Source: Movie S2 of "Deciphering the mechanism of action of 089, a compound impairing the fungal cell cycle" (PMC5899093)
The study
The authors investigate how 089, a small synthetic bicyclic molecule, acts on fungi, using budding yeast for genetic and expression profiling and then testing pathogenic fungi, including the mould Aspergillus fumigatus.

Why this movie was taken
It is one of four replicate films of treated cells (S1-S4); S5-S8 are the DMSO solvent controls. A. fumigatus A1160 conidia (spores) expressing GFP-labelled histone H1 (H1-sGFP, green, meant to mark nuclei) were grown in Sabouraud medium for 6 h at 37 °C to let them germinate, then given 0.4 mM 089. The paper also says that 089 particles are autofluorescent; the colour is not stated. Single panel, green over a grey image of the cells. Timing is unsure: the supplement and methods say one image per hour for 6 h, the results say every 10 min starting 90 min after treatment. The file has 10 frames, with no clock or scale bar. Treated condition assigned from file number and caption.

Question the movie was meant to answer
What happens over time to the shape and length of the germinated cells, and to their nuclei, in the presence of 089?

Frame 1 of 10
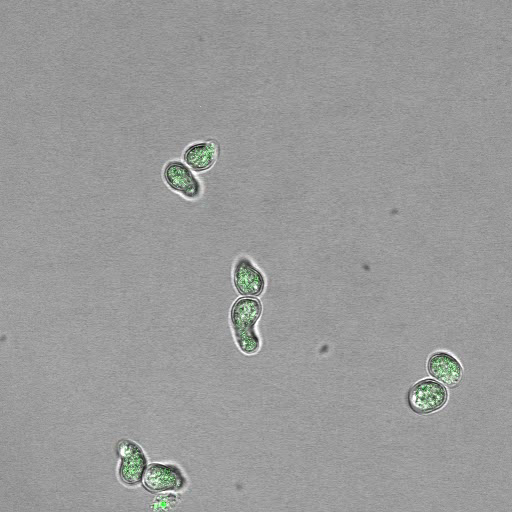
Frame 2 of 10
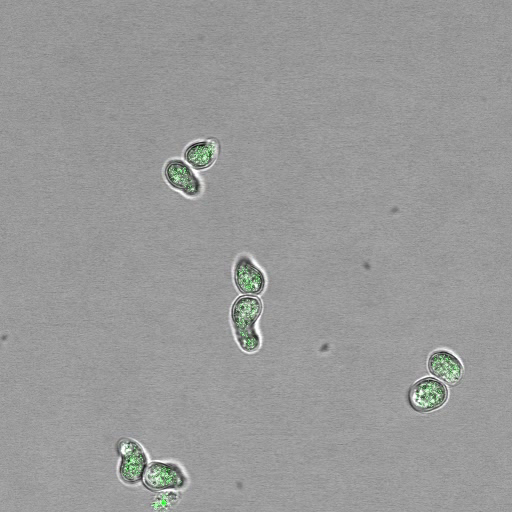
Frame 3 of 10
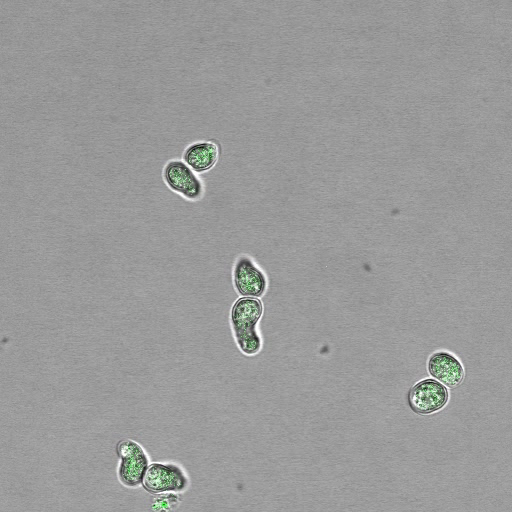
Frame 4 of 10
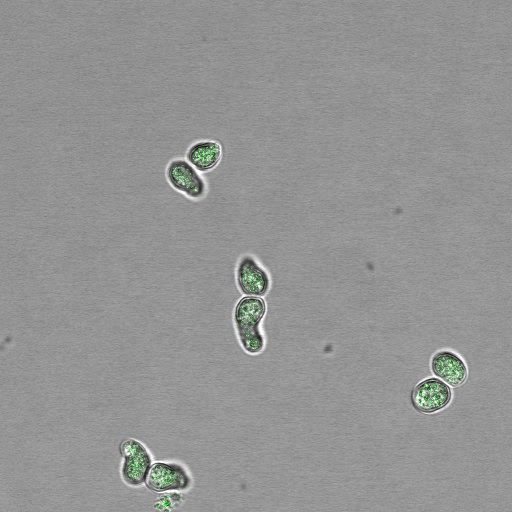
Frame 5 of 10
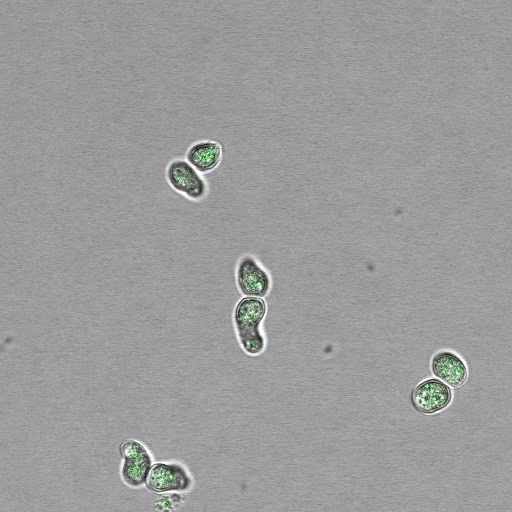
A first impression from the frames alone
The histone reporter never resolves into nuclei, in polarised and unpolarised cells alike. Seen: the H1-sGFP channel shows only grain across the cell bodies, already in the first frame. The earlier notes record compact nuclei in DMSO films. The loss does not depend on germination stage, since the ovoid pair shows it too. Inference: H1 may have left chromatin, nuclei may have broken down, or nuclear GFP may be lost, leaving autofluorescence or 089 signal with stretched contrast. H1 release without DNA loss would be a distinct and informative outcome.

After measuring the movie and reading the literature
Treated mould cells show no glowing nuclei
In 18 of 18 mould cells seen in three films with the antifungal 089 the green nuclear label appears only as faint grain through the cell, while solvent-treated cells show sharp green nuclei; what the grain is remains untested, and the paper shows what look like two of the same cells as an example of the drug's own glow.

What the green signal is cannot be tested here: there is no untagged strain with 089, no DNA stain, no matched raw intensity and no frame before the drug. Only the absence of visible nuclei is established.

Germinating Aspergillus fumigatus cells normally hold several nuclei, and a histone H1-GFP fusion should light each as a compact disc. It does so in all three solvent films opened, from frame 1 and in short cells too. With 089, no such disc is seen in 0 of 8 cells of S2, 0 of 3 of S1 and 0 of 7 of S3, that is 0 of 18. In frame 1, smoothed green is flatter in treated objects (coefficient of variation 0.28-0.90 in S2 and S3) than in DMSO (1.17-1.47). Dimmed, grainy, compressed control nuclei still gave 1.10-1.42.

Some measurements go the other way. With a looser mask, S2 reaches 1.31 in later frames and two late DMSO objects fall to 0.78 and 0.89. Mean displayed green overlaps, 15.8-19.7 in S2 against 17.5-26.7, so net GFP loss is not shown. Part of the coarse pattern persists between frames (r 0.16-0.82), although the fine grain hardly does (-0.09 to 0.36). Nuclei hidden under a cytoplasmic glow were not simulated.

The source figure sharpens the doubt. Figure 4e prints S2 as the H1-sGFP experiment. Figure 4c, captioned as autofluorescent 089 inside washed cells, contains a pair that by eye matches one pair of S2 turned by 90 degrees, although the stated times differ, about 30 against 90 minutes. If the match holds, similar signal is assigned to drug in one panel and to histone in another, and 'nuclei did not divide' cannot be read from these films.

My best account, about 45% and inferred, is loss or dimming of nuclear GFP before filming, leaving weak drug or cell fluorescence. Rivals are an untagged strain or different settings (25%), hidden nuclei (13%) and H1 release with DNA intact (12%). 

The nearest opened paper, PMC10871163, already uses loss of a nuclear histone reporter as a death marker in this fungus; PMC5441896 shows that a small molecule can dim H1-GFP in plants without removing the protein. What is left as new is an undiscussed contrast in 18 cells, without a mechanism.

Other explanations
(1) No H1-sGFP in the treated cells, or different gain or display stretch: about 25%. For: strain of Fig. 4c not stated in the passages read and its panels show no clear nuclei; transmitted-light rendering differs between treated and DMSO films. Against: the supplement says S1-S4 are H1-sGFP. Untested. (2) H1-sGFP released into the cytoplasm with DNA intact: about 12%. For: no nuclei, whole-cell signal, mean displayed green not clearly below DMSO. Against: no DNA marker, no calibrated intensity, and the source labels matching cells as drug signal. Untested. (3) Nuclei hidden by drug glow, plane or compression: about 13%. For: single plane, heavy compression, and masking by glow was not simulated; part of the coarse pattern persists between frames. Against: 0 of 18 cells, frame 1 included; dimmed grainy nuclei without glow mostly stay detectable. (4) Nuclear disassembly or other: about 5%, untested.

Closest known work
Nearest opened: PMC10871163 (passages): in A. fumigatus conidia, loss of nuclear H2A:mRFP fluorescence is used as a death marker, mostly at 4-6 h of H2O2 and before membrane permeability. Same: a nuclear histone reporter is lost in stressed A. fumigatus. Different: H2A-mRFP, H2O2, conidia, flow cytometry. PMC5441896 (passages): salicylic acid lowers H1-GFP and other fluorescence in Arabidopsis without rapid loss of the protein; same reporter type and a small molecule, different organism. PMC5899093 (source, passages and figures): prints the images, reads them as undivided nuclei, and reports cytoplasmic drug fluorescence. PMC5960683 (keyword passages): nothing relevant on nuclei. PMC6095493 (search opening only): H1 exchanges between nuclei in A. nidulans. Left as new: only that H1-sGFP nuclei are not visible in 18 of 18 cells with 089, a contrast the source prints but does not discuss; no mechanism. Five searches found no report of H1 release by 089.

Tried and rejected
Germination stage as the cause: rejected, short DMSO cells have clear nuclei. Compression as the sole cause: disfavoured, as frame 1 already lacks nuclei and degraded control nuclei mostly survive. CV in the loose mask as a classifier over all frames: rejected, it overlaps. Late frames for colour structure: rejected, chroma is blocky. Speckle persistence as proof of real granules: rejected, fine band nearly uncorrelated early and later values open to inter-frame coding. Green debris as proof of drug fluorescence: rejected, DMSO debris is green too. Pixel registration of Fig. 4c onto S2: not possible, figure files are not in the sandbox, so the match is by eye. Not run: simulation of nuclei under added cytoplasmic glow. A sixth movie folder was listed in the sandbox but not read, to keep to the five-movie limit.

